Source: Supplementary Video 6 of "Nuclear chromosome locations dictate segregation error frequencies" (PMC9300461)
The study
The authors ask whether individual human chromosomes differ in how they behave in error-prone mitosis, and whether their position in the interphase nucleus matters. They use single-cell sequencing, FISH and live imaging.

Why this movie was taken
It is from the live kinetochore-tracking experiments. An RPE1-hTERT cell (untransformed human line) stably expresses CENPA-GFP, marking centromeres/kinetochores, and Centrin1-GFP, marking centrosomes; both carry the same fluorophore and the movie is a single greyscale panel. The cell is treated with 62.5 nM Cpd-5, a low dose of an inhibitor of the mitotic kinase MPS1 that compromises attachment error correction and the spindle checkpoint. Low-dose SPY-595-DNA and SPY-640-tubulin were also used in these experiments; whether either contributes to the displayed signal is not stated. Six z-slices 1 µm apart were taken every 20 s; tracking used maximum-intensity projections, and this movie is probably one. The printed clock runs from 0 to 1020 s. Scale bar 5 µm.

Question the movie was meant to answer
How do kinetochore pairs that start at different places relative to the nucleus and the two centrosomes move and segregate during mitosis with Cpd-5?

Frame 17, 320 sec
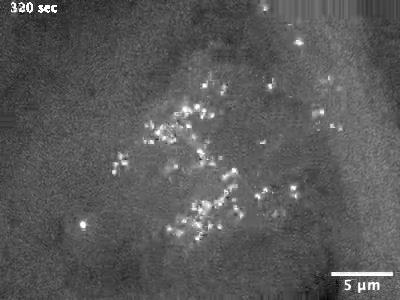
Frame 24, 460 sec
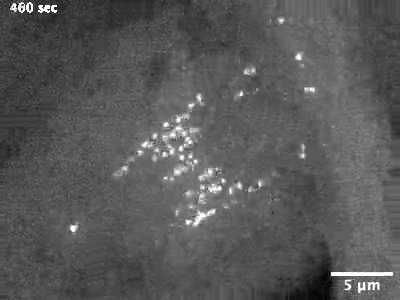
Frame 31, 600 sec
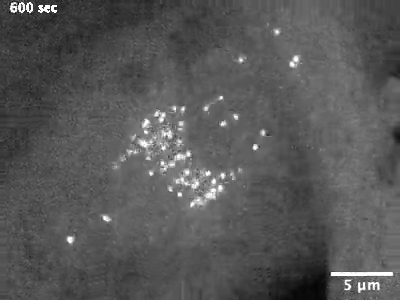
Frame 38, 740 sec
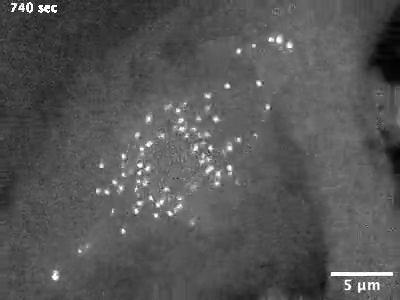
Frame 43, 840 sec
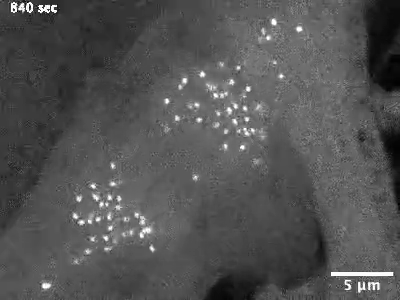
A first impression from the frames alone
A spot lying beyond the second pole converges on it, so the pole may begin split or have a chromosome behind it. Seen: from about 280 s a dimmer spot lies beyond the bright polar spot, on the side away from the plate. The two are roughly 4 µm apart at 320 s, about 3 µm at 460 s, and within about 1–1.5 µm by 640–680 s. The cluster then rearranges, and its two brightest spots are about 2 µm apart at 840 s. No kinetochore is seen leaving the nucleus for that position beforehand. Known: separated or extra centrosomes can cluster during mitosis and promote merotelic attachment; chromosomes stuck behind a pole congress late. Inference: either centriolar material at this pole starts split and then coalesces, or a chromosome behind the pole is drawn in. Either would offer a source of error besides MPS1 inhibition, on the side with most stragglers. The notes left the dim spot unidentified and did not describe the convergence. Spot identity could swap as the cluster rearranges, and a neighbour's centrosome cannot be excluded.

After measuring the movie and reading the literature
Supposed second pole is probably not the pole
In this one cell two bright dots do come together near one end of the spindle, but the paper's own figure and the tilt of the chromosome plate show that the true pole is a different dot, so there is no sign of a split pole joining up; whose dots they are is untested.

What could not be tested comes first. The file has no tubulin, DNA or z information, so the two converging spots cannot be identified, and this is one cell.

The first reader saw a dim spot beyond a bright 'second pole' and noticed the two converge. The distances are right: 3.9 µm at 320 s, 3.3 µm at 460 s, about 0.9 µm at 680 s, although the gap swings widely on the way. The bright spot enters at the upper edge at 220 s with nothing there before; the dim one follows at 280 s.

The bright spot is not the spindle pole at that stage. Figure 3g shows this same cell, rotated, with centrosomes circled. Fitting its prophase panel on three landmarks placed the other spots within a few pixels of movie spots. The circled second centrosome, left out of the fit, fell on a close, unequal doublet inside the nuclear outline. I followed this doublet outward; its distance from the other pole grows from 12.7 to 22.5 µm by 460 s, as a separating centrosome's should. The bright spot is already 22.8 µm away when it first appears. The chromosome plate gives a check that does not depend on the authors: from 220 to 360 s it faces the doublet to within 10 degrees in 8 of 8 frames, but is tilted 14-33 degrees from the bright spot. The same measurement on the control spindle gives 0-4 degrees.

So the real pole travels about 7.5 µm towards two spots from outside the field, and the three move independently. The spots first appear over an adjacent cell, and the one control movie has only two doublets. A neighbour's two separated centrioles, seen in projection, is the simplest reading, but it is inferred, at about 55%. Extra centrioles of this cell or stray chromosomes remain possible. Against the neighbour reading, both spots linger near the pole.

Some measurements cut the other way. The bright spot resembles the opposite pole in shape and brightness. The sideways offset of the kinetochores slightly favours it in the first three frames. When bright spot and doublet touch near 600 s, tracking cost and brightness say they keep their identities, but their shapes change as if they had swapped. Identities after that are uncertain. This does not affect the earlier geometry.

Pole coalescence as a source of merotely is already known in cancer cells (PMC2719800), and nothing here shows it. With centromeres and centrosomes in one colour, the brightest polar spot need not be the pole. Score low.

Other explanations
1. Extra centriolar material of this cell captured by pole D. For: B is as bright as a centrosome and lingers near D. Against: both spots come from outside the field, P1 and D already provide two centrosomes, none in the 1 control. About 20%.
2. Chromosomes outside the main nucleus (for example a micronucleus), drawn to D. For: F has kinetochore-like brightness; B is elongated after 620 s. Against: no clear sister pair; no track from the nucleus. About 15%.
3. The reader's version: B is the second pole, split, then coalescing with F; D would be a kinetochore pair. For: B resembles P1 in shape and brightness; shape change at 580-620 s allows a B/D swap, which would put the authors' 13-min circle on B. Against: plate angle, P1-D growth, and the authors' t=0 circle made with a tubulin dye. About 5%.
4. Compression artefact. Against: B and F persist for tens of frames and show in the separately rendered Fig. 3g. About 2% for the spots as a whole; positions near the top edge at 280-400 s may be off by some pixels.
The rivals add to slightly less than 100% with the neighbour reading; the rest is unassigned.

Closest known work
PMC2719800 (opened at passages): spindle poles coalesce in prometaphase of colorectal cancer cells and promote merotely. Same idea as the reader's; there extra poles were shown by gamma-tubulin, here the spots are not shown to be poles. Nothing is left as new.
PMC9300461 (opened, source): Fig. 3g fixes the pole; does not discuss B and F.
PMC4579388 (opened at passages): eGFP-centrin1 abundance correlates with centriole age in RPE1 and HeLa. Bears on brightness only.
PMC3509025, PMC9101661 (titles and abstract openings only): transient spindle geometry defects; polar chromosome risks.

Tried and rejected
Block freezing or edge smear as the source of F: partly frozen frames exist, but F persists and shows in Fig. 3g. B and F as one rigid split centrosome: step correlations near zero. D as a kinetochore pair drawn to pole B (my first reading of): rejected by the t=0 circle, P1-D growth and plate angle. Spot type from brightness: only suggestive because of saturation and overlap. Excluding a B/D swap at 560-640 s: linking cost and flux favour no swap, shape does not, so it is left open.

